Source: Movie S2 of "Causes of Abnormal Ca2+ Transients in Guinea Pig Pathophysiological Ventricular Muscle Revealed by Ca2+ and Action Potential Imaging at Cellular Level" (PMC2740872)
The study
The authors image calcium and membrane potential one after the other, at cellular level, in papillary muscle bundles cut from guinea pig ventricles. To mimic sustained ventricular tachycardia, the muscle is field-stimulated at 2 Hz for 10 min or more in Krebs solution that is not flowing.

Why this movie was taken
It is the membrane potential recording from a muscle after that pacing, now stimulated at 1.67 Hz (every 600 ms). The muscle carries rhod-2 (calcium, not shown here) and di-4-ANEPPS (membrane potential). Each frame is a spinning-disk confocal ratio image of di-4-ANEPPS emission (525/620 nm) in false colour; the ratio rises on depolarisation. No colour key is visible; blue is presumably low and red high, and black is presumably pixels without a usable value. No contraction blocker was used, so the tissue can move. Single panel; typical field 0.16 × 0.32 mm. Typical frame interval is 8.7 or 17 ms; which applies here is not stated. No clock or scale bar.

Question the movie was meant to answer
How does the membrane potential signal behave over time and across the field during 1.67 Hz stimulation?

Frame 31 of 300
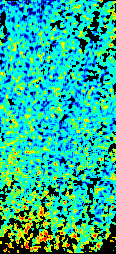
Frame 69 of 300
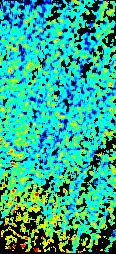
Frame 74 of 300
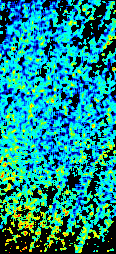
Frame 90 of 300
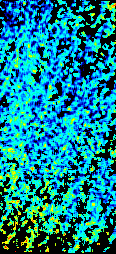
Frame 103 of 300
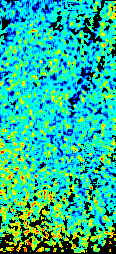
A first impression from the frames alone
Rhod-2 leakage could mimic both the early sag and the low ratio after strong beats. Seen: in odd beats the ratio sags early, then settles below the level that follows weak beats and creeps back. Known: the muscle also carries rhod-2, whose orange-red emission can reach a 620 nm channel, the denominator of the 525/620 ratio. Inference: a large calcium transient could raise the denominator and lower the ratio without any voltage change, making strong beats look shorter. The notes blame movement only. The low level follows displacement and persists later than a usual calcium transient, so leakage is unlikely to explain everything, but it could inflate the 40 ms difference.

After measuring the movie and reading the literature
Low ratio after strong beats: probably motion
After each of the four strong beats recorded, the voltage-dye ratio dips below its usual resting level while the muscle slides through the view; movement is the likelier cause, calcium-dye leakage was not tested directly, and in a worst-case calculation leakage would remove only about a quarter to a third of the beat-to-beat difference in action potential length.

The tests that would settle this, separate 525 and 620 nm images and muscles loaded with one dye, are not in the files. The cause of the dip is therefore inferred.

What is seen is secure. In 4 of 4 strong beats the ratio sags early and then rests below the level after weak beats, creeping back. The trough is about a quarter of the displayed action potential. Strong-beat durations are shorter than weak ones in 4 of 4 against 4 of 4 beats.

The lead proposes that rhod-2 light raises the 620 nm denominator. The best available control is already printed. In Fig 2A-b the same muscle gives large rhod-2 transients, yet in 0 of 4 beats does the ratio dip or creep. In Fig 2A-c, which plots this recording, the 525 nm channel has a hump together with 620 nm, which rhod-2 should hardly cause. After weak beats rhod-2 still falls while the ratio is flat. The authors report cross-talk below 1%, but the wording is loose and 1% would be about the size of the dip.

Some measurements favour leakage. Most tiles, 39 of 48, go down. In the 16 best-filled tiles the trough is deeper where local rhod-2 change is larger (rho -0.59). Rhod-2 is also already high when the early sag appears.

Movement is the likelier main cause, at about 65%. Tissue slides 57-63 of 254 pixels during the trough, pixels drop in and out of the average, and 9 of 48 tiles rise, which leakage alone cannot do. But following the tissue cancels the dip in only 3 of 7 boxes, and calcium and displacement are too alike in shape for regression to decide. The lack of a dip in Fig 2A-b also counts against motion unless the muscle moved less there, which is not plotted.

How much could leakage matter? Adding back the whole trough as if it were all leakage cuts the movie's duration difference from 53 to 38-40 ms, and strong and weak beats still do not overlap. It would remove more than half of the early-sag difference, so that feature alone is not safe evidence of faster repolarisation.

The nearest paper opened shows that an emission ratio alone can leave about 12 ms of motion bias in beating rabbit hearts. Dye cross-talk is likewise a recognised hazard. This is a fair caution about one recording from one muscle, with no new biology; the published direction of the alternation stands under the corrections tried.

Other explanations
RHOD-2 LEAKAGE INTO F620 (the finding): about 18% as main cause of the trough, about 35% that it contributes some share.
For:
- Rhod-2 emission fits the 580-660 nm band.
- Rest-phase time course fits (R2 0.969).
- In the 16 best-filled tiles a deeper trough goes with a larger local rhod-2 change (rho -0.59, p 0.016; 32 tiles rho -0.35, p 0.05; 48 tiles rho -0.24, p 0.10). Tiles are not independent, S1 is display-saturated, and motion affects both measures.
- Tissue-following rhod-2 is already near its plateau when the sag appears.
- Fig S2-B shows a faint dip after large-calcium beats.
Against:
- Fig 2A-b, same muscle and dyes: rhod-2 rises from about 7000 to 8500, yet in 0 of 4 beats is there a dip or creep, to about 0.0002 by eye. The A-c dip is 0.0006-0.0008 with rhod-2 11300 to 14200, so about 0.0003-0.0006 was expected. Gain may differ between panels.
- After weak beats rhod-2 still falls while ratio stays flat and F620 does not fall.
- Methods: contamination of Ex488 channels below 1%. The sentence is ambiguous, and a transient of 1% of F620 would be dip-sized.
REAL DEEPER RESTING POTENTIAL after strong beats: about 10%. Absent in 2A-b and of mixed sign across tiles; no electrode record.
COLOUR OR MASK ARTEFACT ONLY: about 3%. The paper's plotted ratio also dips; masking may enlarge it.
APD ALTERNATION ENTIRELY ARTEFACT: about 8%. Survives the corrections tried, but none used raw channels.

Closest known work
Nearest: PMC13370694 (passages opened). Emission ratiometry plus motion tracking checked against monophasic APs in rabbit heart: ratiometry alone left an APD80 bias of 12.2 ms, the combination removed it. Same: residual motion error in an emission ratio from contracting muscle. Differs: whole heart, no rhod-2, no alternans. Left as new here: only the estimate for this one movie, which is a data check, not a finding.
PMC2740872 (source, opened): same recording, cross-talk statement and APD alternans; does not discuss the dip.
PMC10952556 (passages opened): review of motion artefact and ratiometry; same general hazard.
PMC8874316 (passages opened): voltage/calcium cross-talk as a recognised problem; different voltage dye.
PMC6876868 (passages opened): single-dye controls for rhod-2 and RH237, negligible cross-talk; the kind of control needed here, other dye and filters.
PMC6416196 (passages opened): spectral congestion in general.

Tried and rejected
Tracking as proof of motion: cancels the trough in 3 of 7 boxes only, and half-shift and wrong-phase controls also change it. Dropped as proof.
Regression of rest-phase ratio on rhod-2 and displacement: collinear and dependent on which displacement track is used. Undecided.
My earlier argument that the early sag must be real because it precedes displacement: weakened. Rhod-2 has risen by then, and worst-case leakage removes over half of the strong-weak difference.
My earlier statement that regional troughs do not follow rhod-2: holds for 48 tiles, but in the 16 best-filled tiles they do.
Rest slope within S2: the rhod-2 display value is nearly flat there, so little power.
S1 saturates the display in strong beats, compressing rhod-2 amplitudes.
First APD script stopped with an error and was rewritten. Values from figures were read by eye.

